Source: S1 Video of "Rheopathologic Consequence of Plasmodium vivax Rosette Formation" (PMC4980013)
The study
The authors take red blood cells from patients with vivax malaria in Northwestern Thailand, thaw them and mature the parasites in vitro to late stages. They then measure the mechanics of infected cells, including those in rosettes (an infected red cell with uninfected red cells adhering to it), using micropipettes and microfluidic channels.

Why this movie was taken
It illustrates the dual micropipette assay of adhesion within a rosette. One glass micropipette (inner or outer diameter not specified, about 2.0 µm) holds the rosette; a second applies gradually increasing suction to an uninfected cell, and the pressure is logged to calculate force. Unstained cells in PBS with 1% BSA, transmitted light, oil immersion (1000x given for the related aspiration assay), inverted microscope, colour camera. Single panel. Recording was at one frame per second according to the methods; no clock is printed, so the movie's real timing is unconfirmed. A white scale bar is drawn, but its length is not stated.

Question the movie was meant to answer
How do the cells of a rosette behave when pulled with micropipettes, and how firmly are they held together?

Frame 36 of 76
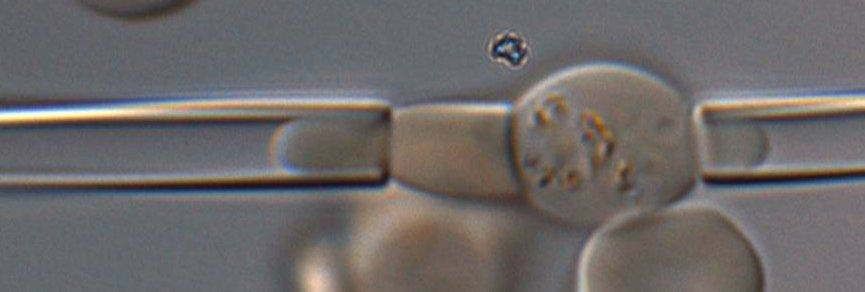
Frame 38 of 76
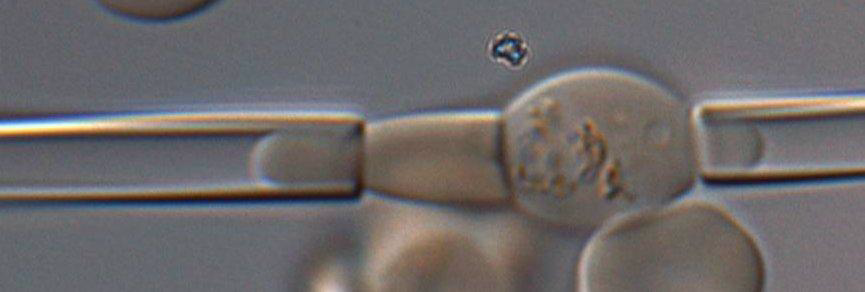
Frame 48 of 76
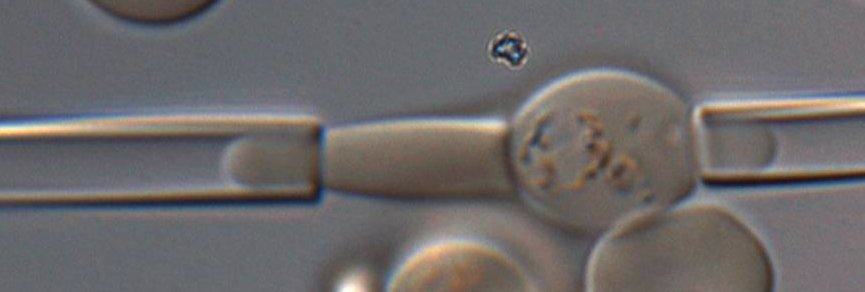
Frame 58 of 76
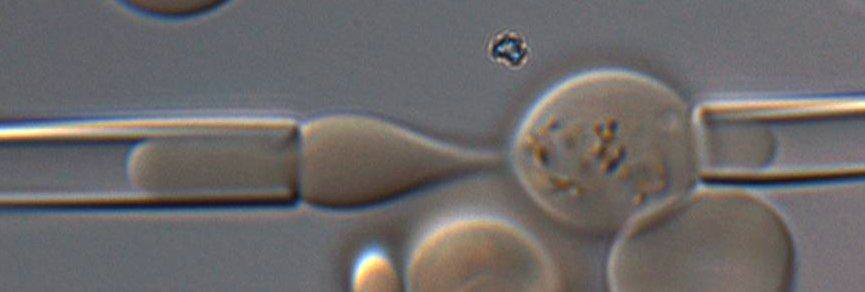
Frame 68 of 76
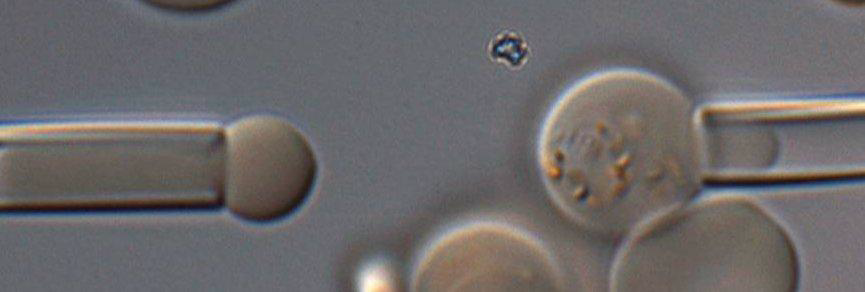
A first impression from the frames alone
The contact peels to a neck while the pulling pipette is almost stationary. Seen: between about frames 52 and 58 the pipette mouth hardly moves, yet the partner's foot shrinks from a broad face to a thin neck, its tongue lengthens steadily, and the host first stays oval and then shortens. The final decohesion therefore does not need further pipette retreat. Inference: either rising suction transfers membrane and cytosol into the tongue and peels the margin, or the bonds creep apart under sustained load. Established: noncovalent adhesion bonds usually have load-dependent lifetimes, so a rosette could fail by time under load rather than at one fixed force. The background frames the assay as a force measurement, so dwell time and peel geometry could matter to the value obtained.

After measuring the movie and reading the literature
Rosette contact peels while the pipette stands still
In the one filmed rupture of a vivax malaria rosette, the uninfected cell's attachment shrank to a thin neck while the pulling pipette stood still and drew more of the cell in, but the final break fell in an interval in which the pipette also jumped back, and what drove the shrinkage cannot be told without the pressure record.

What cannot be done comes first: the pressure log that would settle the cause is not published, and the film holds one rosette and one rupture. The cause is untested.

The core observation stands for that event. In frames 53-58 the mouth of the pulling pipette stays within half a pixel, while the partner's foot on the infected cell falls from about 54 to 13 px and the tongue lengthens by about 43 px. The host is longest at frame 53 and then shortens. Registration, frame differences and alternative edge rules argue against drift or repeats.

Three limits apply. The foot had been thinning since about frame 38 with the whole stretched body; necking starts near frame 51. The pipette stepped back 11 px in frames 51-53. And the break falls between frames 58 and 59, with a 73 px retreat, so rupture without retreat is not shown: of four loaded holds, one formed a neck and none shows the final break.

What drove the peel? In frames 49-51 the mouth is fixed, yet the tongue grows, the host is drawn further out and its tongue in the holding pipette shortens. That suggests extra suction, which the Methods say was gradually increased. I favour suction-driven peeling at about 60%. Several measurements cut against certainty. In 53-58, and earlier in 39-44, the contact narrowed while the host unloaded, as time-dependent loosening would also do. In the 25-27 hold the tongue grew slightly with no neck. After the break the cell crept in only slowly. The holding tongue's baseline drifts, and the volumes lost and gained do not balance.

The source prints the neck in Fig 2A but reports only detachment force; the passages read do not treat contact width or dwell. Fig 1 concerns stiffness. The nearest paper opened, PMC6177484, treats detachment of infected cells in this kind of assay as peeling, with about a 20% fall in contact diameter before complete detachment. Shrinking contacts under load are known for red cell doublets (PMC9763627). What is left is one vivax rosette followed frame by frame to a neck at a fixed pipette. No other movie can test it; S5 has no pipette.

This is an ordinary assay detail, a new case of known peeling. That the reported force depends on when pressure is read along the peel is an inference.

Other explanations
1. Time-dependent bond failure or peel instability at steady suction as the main driver of frames 53-58: about 25%. For: mouth fixed, host unloading as the foot falls from 53.5 to 13 px; foot narrowing with host unloading already in 39-44; holding-tongue deflection at 38-40 was as large or larger and did not detach the cell (confounded by baseline). Against: load rises with tongue growth in 49-51. Untested: needs the pressure log.
2. Delayed viscoelastic response to the 11 px retreat of frames 51-53: about 15%. For: it immediately precedes necking. Against: tongue growth had begun in the 49-51 hold; the larger 32 px retreat of frames 44-46 shortened the tongue (103 to 84 px).
3. Retreat matching each narrowing: excluded for 53-58; not excluded for frames 51-53 or for the final break.
4. Drift, focus or repeated frames: unlikely. Holding-pipette shifts stay within about 1 px in 34-58, neighbouring frames all differ, edge variants agree.
5. Bonds persist at the tip while the partner's membrane is drawn into a tether: not separable from full peeling at frames 56-58.

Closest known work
Nearest, opened: PMC6177484, dual-pipette step-pressure detachment of P. falciparum-infected cells from CHO-CSA cells. Same: assay geometry, F = P x pipette area, detachment considered as peeling with reducing contact. It plots contact diameter against pressure in one experiment, with only a 20% reduction from 40 to 100 Pa before complete detachment at threshold. Left as new here: a vivax rosette, and frame-by-frame shrinkage to a thin neck at a fixed pipette position, in one event.
PMC9763627 (opened): red cell doublets under optical tweezers; contact area falls while adhesive force rises; fibrinogen cross-bridges, no malaria.
PMC9938206 (opened): red cell pairs pulled apart by micropipette and AFM, surface pulled out before separation; retraction-driven, fibrinogen.
PMC4980013: the source, opened. Nash et al. 1992, the assay's origin, was not opened (not found in the searches), so it may already describe this.

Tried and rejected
Volume balance: direction right, amounts do not close (11 against about 16-18 x10^4 px^3). Holding tongue as a calibrated gauge: rejected (drift, jump at 26-27). Earlier hold 25-27 as a control: tongue grew slightly without necking, so growth alone is not diagnostic. Post-break hold as a suction gauge: slow creep only, uninformative. Host transverse height: too noisy. Automatic values after frame 59 in a check and for frame 29 in a check locked on wrong edges and were discarded. S5 as a repeat: rejected. Forces and micrometres: not computed, no pressure or scale length.

